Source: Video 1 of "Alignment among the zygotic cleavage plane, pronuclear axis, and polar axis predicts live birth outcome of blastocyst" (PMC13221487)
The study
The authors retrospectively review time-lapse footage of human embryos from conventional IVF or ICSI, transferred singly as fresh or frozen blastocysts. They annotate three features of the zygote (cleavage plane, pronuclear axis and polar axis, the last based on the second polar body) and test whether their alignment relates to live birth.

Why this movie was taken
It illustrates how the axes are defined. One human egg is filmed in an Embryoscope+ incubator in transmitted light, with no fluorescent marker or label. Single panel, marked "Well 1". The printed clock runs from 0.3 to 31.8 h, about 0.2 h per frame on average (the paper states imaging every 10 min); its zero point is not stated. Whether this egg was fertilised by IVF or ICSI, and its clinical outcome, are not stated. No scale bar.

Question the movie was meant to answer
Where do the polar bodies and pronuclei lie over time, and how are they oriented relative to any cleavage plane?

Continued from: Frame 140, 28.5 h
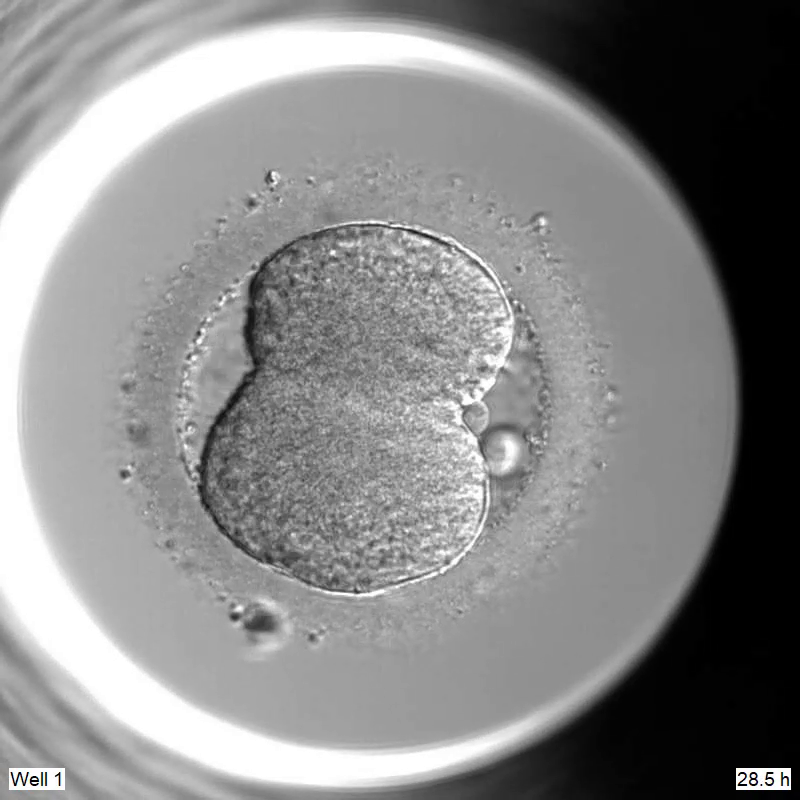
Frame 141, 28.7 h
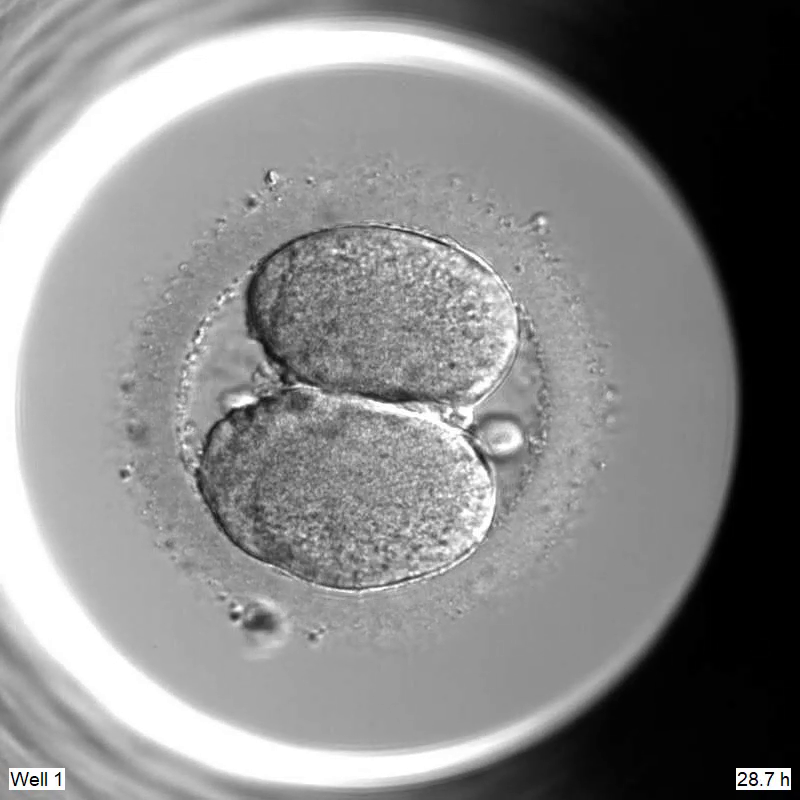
The zygote has become a two-cell embryo in outline: within about 10 minutes the broad bridge at its waist gives way to a continuous boundary between two oval blastomeres. The actomyosin ring has probably closed most of the way while new membrane was added to the furrow. A narrow cytoplasmic bridge could persist, because abscission usually finishes later and no midbody is resolved. No nuclei are visible yet.

The blastomere beside the compact polar body remains slightly larger in projection. The cleavage plane runs nearly toward that polar body, and so still roughly contains the last pronuclear axis.

Where the furrow closed opposite the polar bodies, the surface becomes scalloped, and small blebs or fragments appear in the perivitelline space. Furrow contraction may be detaching weakly anchored membrane from the cortex; whether these bodies will be resorbed is unknown. On the polar-body side, the clear vesicle is no longer distinct, and irregular material fills the cleft, so it may have been squeezed, ruptured or hidden.

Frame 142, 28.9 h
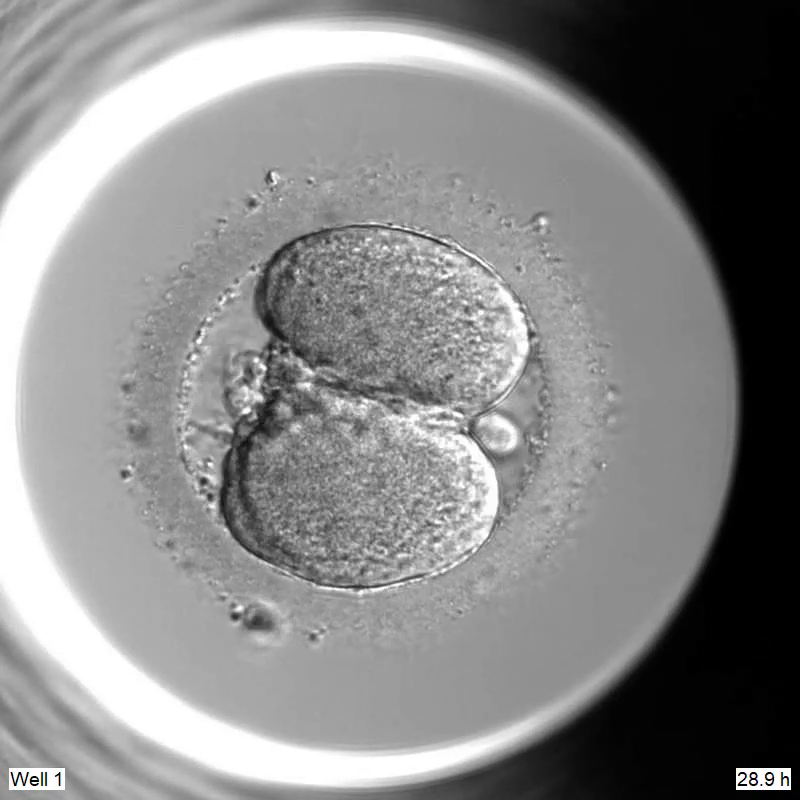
The new two-cell embryo is fragmenting at its cleavage site, mainly on the side opposite the compact polar body. Within about 10 minutes, the few small blebs there become a cluster of vesicles, with granular, cytoplasm-like material filling that end of the cleft. Strong furrow contraction may be tearing membrane from the cortex and pushing cytoplasm into the blebs; whether they remain connected to a blastomere is unclear.

The blastomere beside the compact polar body draws that flank inward by about 7% of its width. It leaves thin strands and granules in the widened perivitelline space, perhaps retraction fibres or shed fragments, and its size advantage nearly disappears in projection. Its sister shifts toward the polar-body side.

The contact zone becomes folded, probably as new membrane and cortex readjust, and tilts by roughly 10°. It still runs toward the compact polar body, now nestled at the cleft, so the cleavage–polar relationship persists despite this movement. No nuclei are visible yet.

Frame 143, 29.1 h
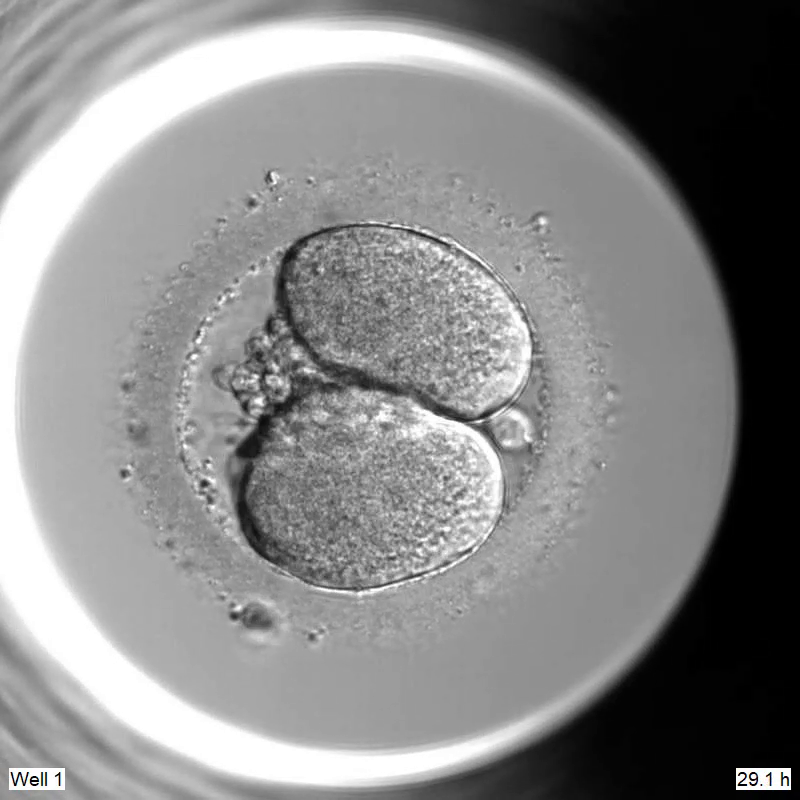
The two-cell embryo is rounding up its blastomeres and separating them more cleanly from the fragments. Within about 10 minutes, the folded contact zone becomes a smooth, gently S-shaped boundary, and the ragged material at its end resolves into a grape-like cluster of discrete vesicles. Cortical actomyosin is probably regaining even tension after cytokinesis, smoothing the new membrane while the blebs round up or pinch off. Some may still be attached, and any cytoplasm in them could be lost to the blastomeres.

Both blastomeres draw in their flanks on the fragment side, shortening by roughly 5–7% and shifting slightly toward the polar body. The thin strands there fade, as retracting or breaking membrane tethers would, though focus could contribute.

The compact polar body moves outward toward the zona, probably pushed by the converging blastomeres, and its outline becomes less regular. It still marks that end of the cleavage plane, whose overall tilt hardly changes. No nuclei are visible yet.

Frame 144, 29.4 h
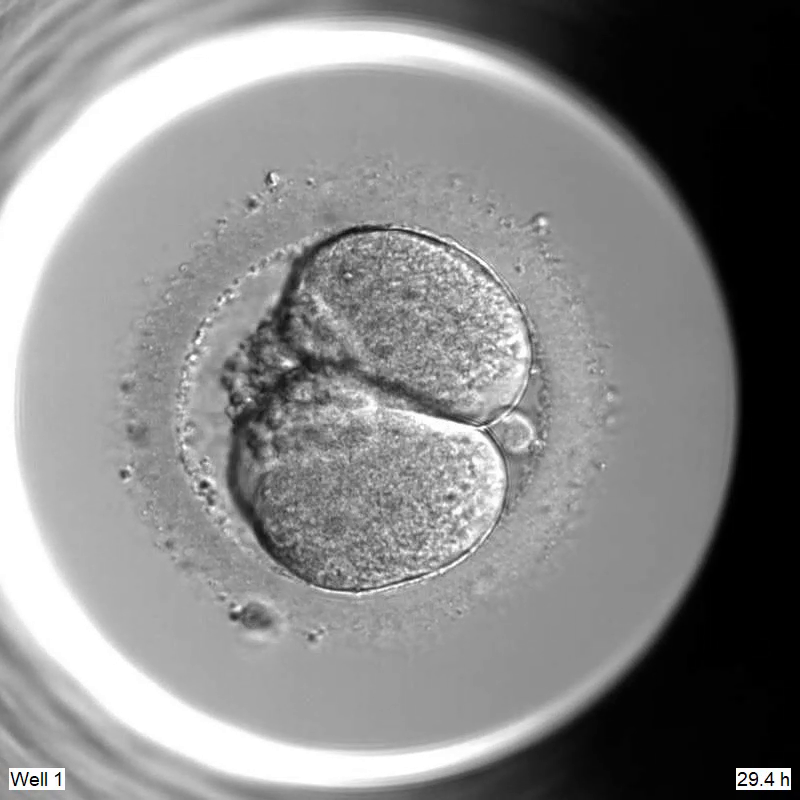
The two-cell embryo is still remodelling its surface at the fragmented end of the cleavage plane, so my reading at 29.1 h that the blastomeres were separating cleanly from the fragments was premature. The grape-like cluster is now compact and coarse, pressed against both cells. The upper blastomere's crisp flank there has given way to a band of lumpy material bounded inside by a faint line, and similar lumps overlie its sister. The blastomeres may be reabsorbing attached blebs or forming new ones, or fragments may be sliding over their surfaces; a focus change could add to the overlap.

The lower blastomere bulges slightly on that flank, where a clear rim now separates its edge from the granular cytoplasm. Organelles have probably withdrawn from the cortex, or a shallow bleb has lifted.

Toward the compact polar body the contact straightens, consistent with more even tension. The polar body rounds up again and still marks that end of the cleavage plane. No nuclei are visible.

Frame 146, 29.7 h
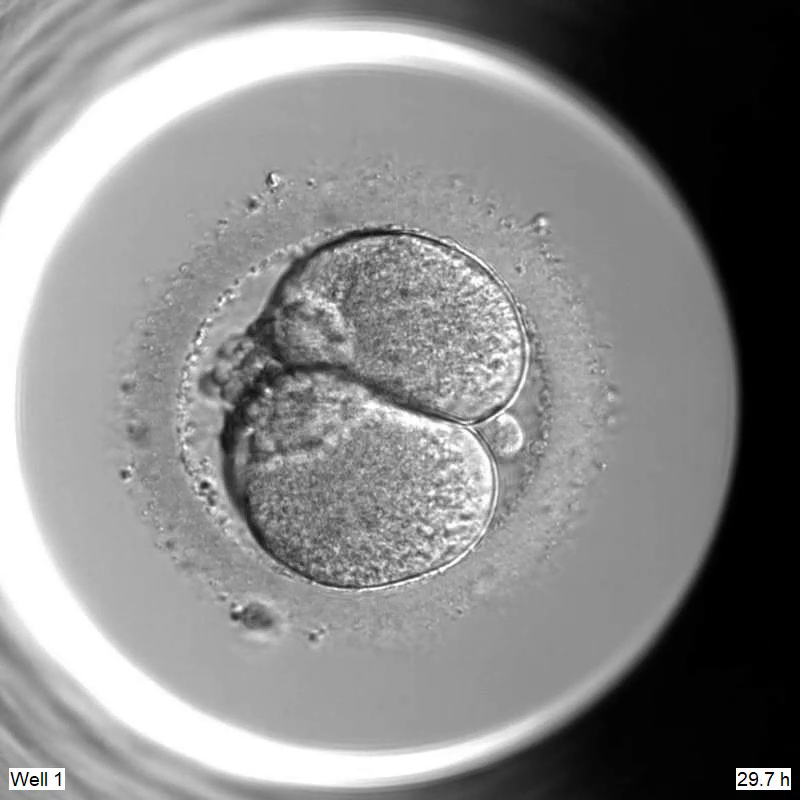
The two-cell embryo is probably taking attached blebs back into its blastomeres, the likelier now of the options I gave at 29.4 h. Both cells extend a few percent toward the fragments and regain smooth flanks there, while the outer cluster shrinks and is displaced outward. Cortical actomyosin probably reassembles beneath the bleb membrane and pulls it in, returning cytoplasm to the cell.

Lumpy material now lies within both cell outlines. In the upper blastomere, it rounds into a coarse patch about a third of the cell's width; in the lower one, it forms a broader zone with a distinct inner edge. These may be recovered cytoplasm not yet mixed in, though fragments lying above or below the cells would look similar. The upper patch lacks a clear envelope or nucleoli, so it is not convincingly a nucleus.

The polar-body-side surfaces retreat slightly, and the compact polar body follows them inward, still marking that end of the little-changed cleavage plane.

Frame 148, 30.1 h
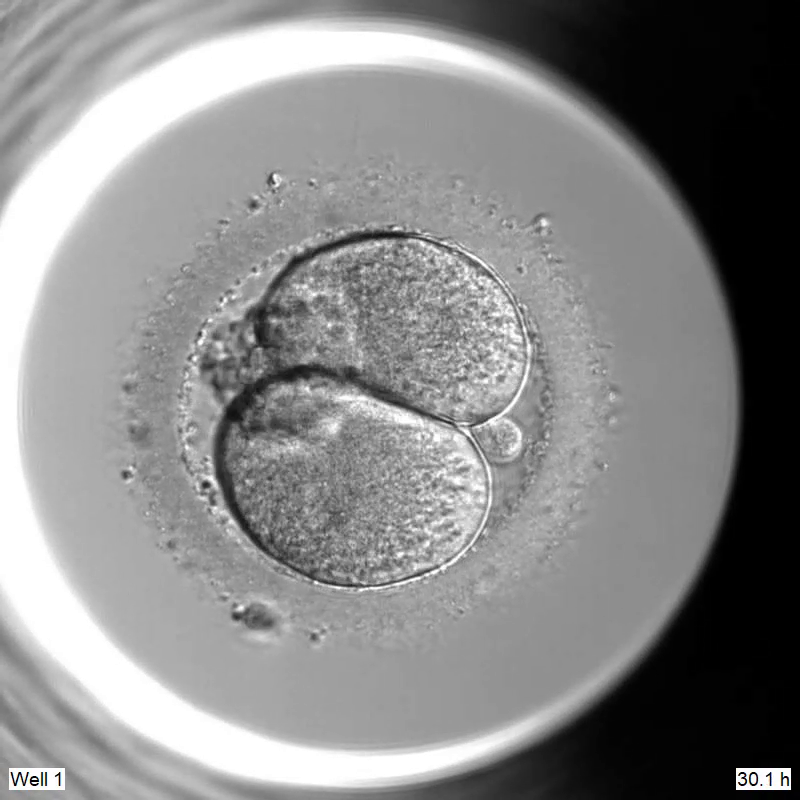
The two-cell embryo is probably blending recovered bleb material into its cytoplasm, which modestly supports the reabsorption I favoured at 29.7 h. In the upper blastomere, the coarse patch loses its rounded edge by 29.9 h and spreads into a mottled area with a faint inner border. In the lower one, the lumpy zone shrinks toward the contact and its sharp inner edge fades. Cytoskeletal stirring could mix in such material, although overlying fragments sliding out of focus would look similar. A few dark spots appear in the upper patch, but without an envelope they do not identify a nucleus.

Both blastomeres extend a few percent further toward the fragments with smooth, continuous rims, as expected if cortical tension is evening out. The outer cluster persists, crowded against the zona, so some fragments are probably fully detached and their cytoplasm lost.

The lower blastomere retreats slightly from the compact polar body, which follows into the cleft and still marks that end of the nearly unchanged cleavage plane.

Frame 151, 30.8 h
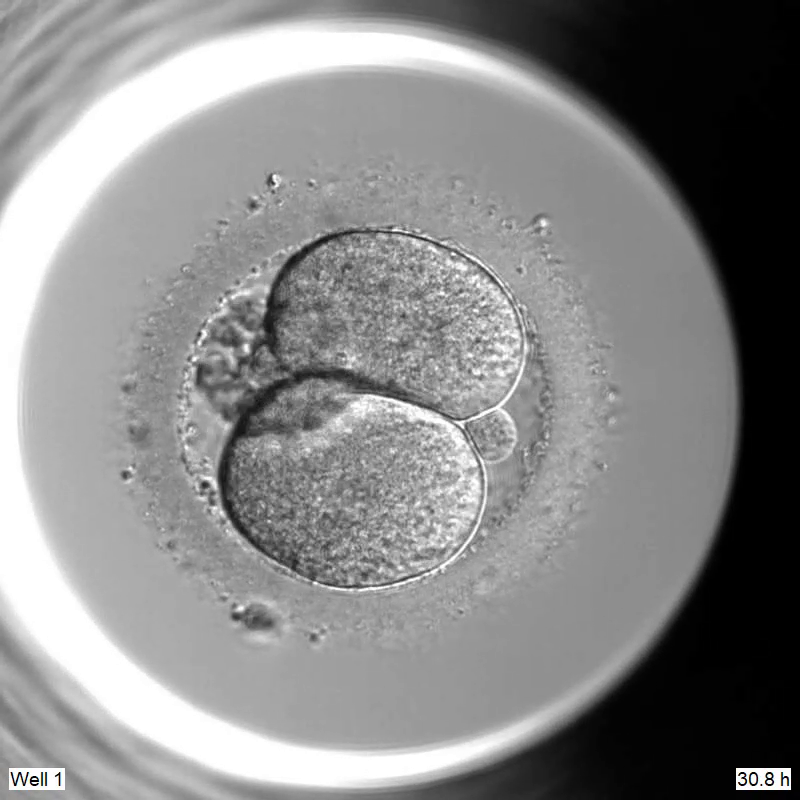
The two-cell embryo's blastomeres are evening out unequally. In the upper cell, the mottled patch fades until fine granules fill the region by 30.8 h, which fits reabsorbed cytoplasm being mixed in, or an overlying fragment moving away.

In the lower cell, the lumpy zone does the opposite: it gains a sharp, lens-like edge by 30.2–30.4 h, then becomes a wedge reaching that cell's flank. That weakens my 30.1 h reading of mixing there. A fragment or part of the sister cell overlapping it in depth is now likelier, although a cytoplasmic domain with segregated organelles is possible. The clear halo beside it could be organelle-poor cytoplasm or an optical edge.

Both blastomeres shorten slightly and draw back from the fragments, which remain outside as a coarse cluster, so reabsorption is incomplete at best. The compact polar body settles against both cells at the opposite cleft and changes from a near sphere to a broader, D-shaped form with visible granules, about a sixth longer along the cells. It is probably being flattened against them, although a shift into focus could add to this. It still marks that end of the cleavage plane. No nuclei are visible yet.

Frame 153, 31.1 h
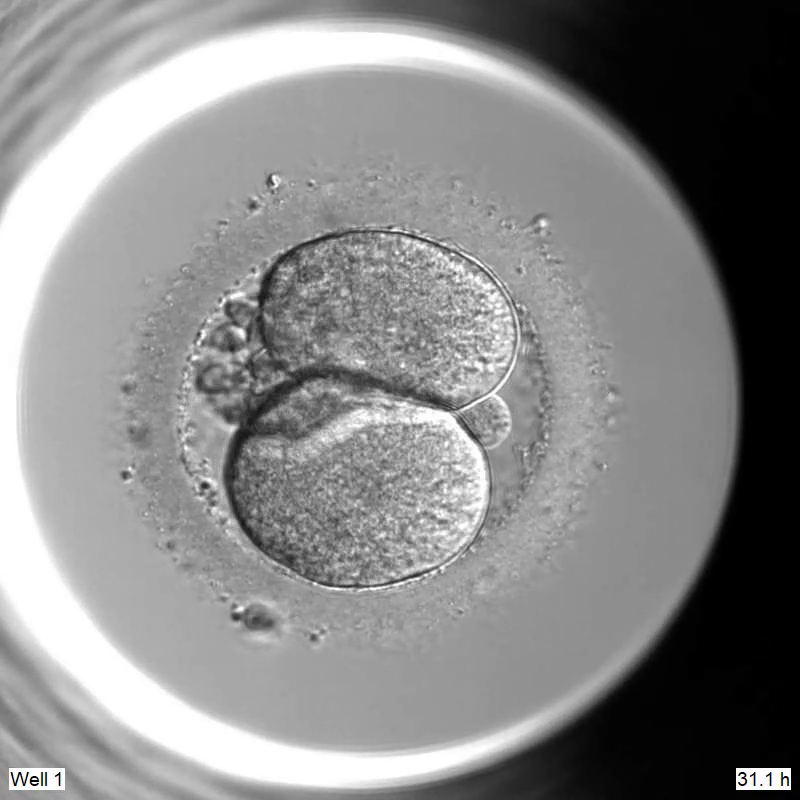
The two-cell embryo's blastomeres are sliding slightly past each other. The upper cell shifts a few percent of its length toward the fragments while its sister moves a little the opposite way, with almost no change in size or contact tilt. Uneven cortical tension or adhesion inside the tight zona could shear them like this.

The lower blastomere presses a little further onto the compact polar body, which was already flattened against both cells at 30.8 h and stays partly hidden in the cleft. It still marks that end of the cleavage plane, so the alignment survives although the polar body moves passively.

The lower cell's wedge keeps its place, while the clear band beside it becomes broader and more continuous along the contact. That modestly favours organelles withdrawing from this region, but an overlapping fragment or sister cell remains possible. The outer cluster resolves into separate vesicles, probably loosened as the cells shift, though focus could help. No nuclei are visible yet.

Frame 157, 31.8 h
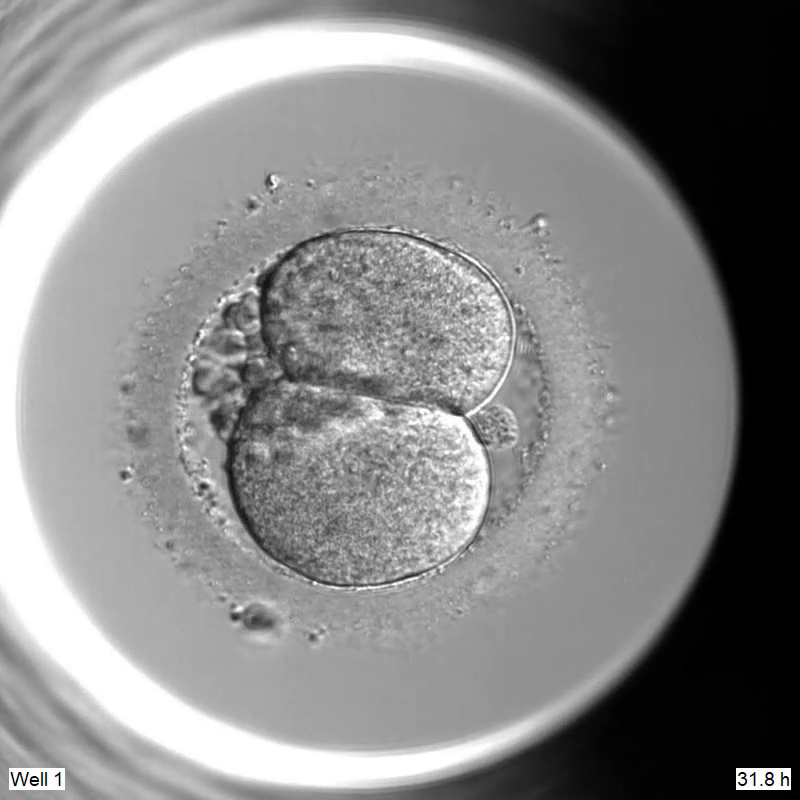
The two-cell embryo is flattening its blastomeres against each other. The lower cell's shoulder, which arched into its sister at 31.1 h, sinks over about half an hour, and the contact becomes nearly straight. More equal cortical tension, or growing adhesion, would do this.

As the arch sinks, the lower cell's wedge loses its sharp edge from about 31.4 h and breaks into mottled patches, and the clear band beside it becomes patchy. This weakens the organelle withdrawal I favoured at 31.1 h. The two cells probably overlapped in depth and now meet more squarely, though segregated cytoplasm remixing would look similar.

The fragments remain packed at the opposite end, so that cytoplasm has not been recovered. The compact polar body sits slightly farther out, still at its end of the cleavage plane. That plane roughly contains the last projected pronuclear axis. This body can be traced back to the patch present before the second body appeared, so it is probably the first polar body, and the second is no longer recognisable. No nuclei are visible about three hours after cleavage.

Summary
The human egg most likely completed meiosis II, combined two pronuclei and divided once. A new body at the cortex by 5.0 h fits second polar body extrusion after activation. Pronuclear material appeared near the polar bodies (8.7–11.5 h), then moved toward the cell's centre (13.8–15.6 h), probably by microtubule–dynein pulling as in mouse (PMC7864974). Two overlapping outlines resolved by about 16 h, slid apart from about 17.3 h and lay side by side by 20.9 h, making fertilisation likely. Both vanished almost together by 26.2 h, as expected when mitotic kinases act through a shared cytoplasm.

The zygote elongated by 28.4 h, furrowed at 28.5 h and was two cells in outline at 28.7 h, consistent with an anaphase spindle directing an actomyosin ring. Blebs and fragments gathered at the cleft end away from the polar bodies. Early reabsorption remains possible, but a cluster persisted. The blastomeres rounded, slid slightly, and flattened together by 31.8 h. Spindle, chromosomes and daughter nuclei were never visible.

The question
The movie answers it partly. Both presumed polar bodies lie on the same side of the zygote (13.3 and 28.4 h). The pronuclear pair settles near the centre. Its projected axis points between them from 20.9 h, swings about 8° toward the compact body at 22.8–24.6 h, and returns before the envelopes break down. The 28.5 h furrow enters between the compact body and the other's remains, within about 10° of that last axis. The finished plane runs toward the compact body (29.4 and 31.8 h), so it roughly contains the last pronuclear axis.

The second polar body's behaviour limits the polar axis: it crawls, blebs and becomes indistinct, while the body that persists is probably the first. One focal plane also leaves true three-dimensional angles unknown, and one embryo cannot link alignment to live birth.

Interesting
1. *Polar body identity.* The compact body occupies the original patch's site, while the blebbing body matches the newcomer. If so, the surviving landmark is the first polar body, and the second moved and degenerated, as second polar bodies often do (PMC11989818). I have good confidence to 28.4 h and moderate confidence after the furrow. Focal stacks with frequent imaging from extrusion could track both.

2. *One-sided fragmentation.* Fragments collect at the cleft end opposite the polar bodies from 28.7 h. Cortical anchoring or furrow tension may differ between the two ends. The location is clear, the cause speculative. Live actin, myosin and membrane imaging in donated zygotes could test this, and DNA staining could show whether chromosomes are lost.

3. *Cytoplasmic zoning.* Coarse granules gather at one side of the periphery by 13.3 h and more widely by 15–18 h, around finer cytoplasm. This persists while pronuclei are present, then evens out over one to two hours after they break down. Microtubules may sort organelles in interphase and mitosis release them. I have moderate confidence in the change, low in the mechanism. Mitochondrial and microtubule imaging, with reversible microtubule depolymerisation, could test it.

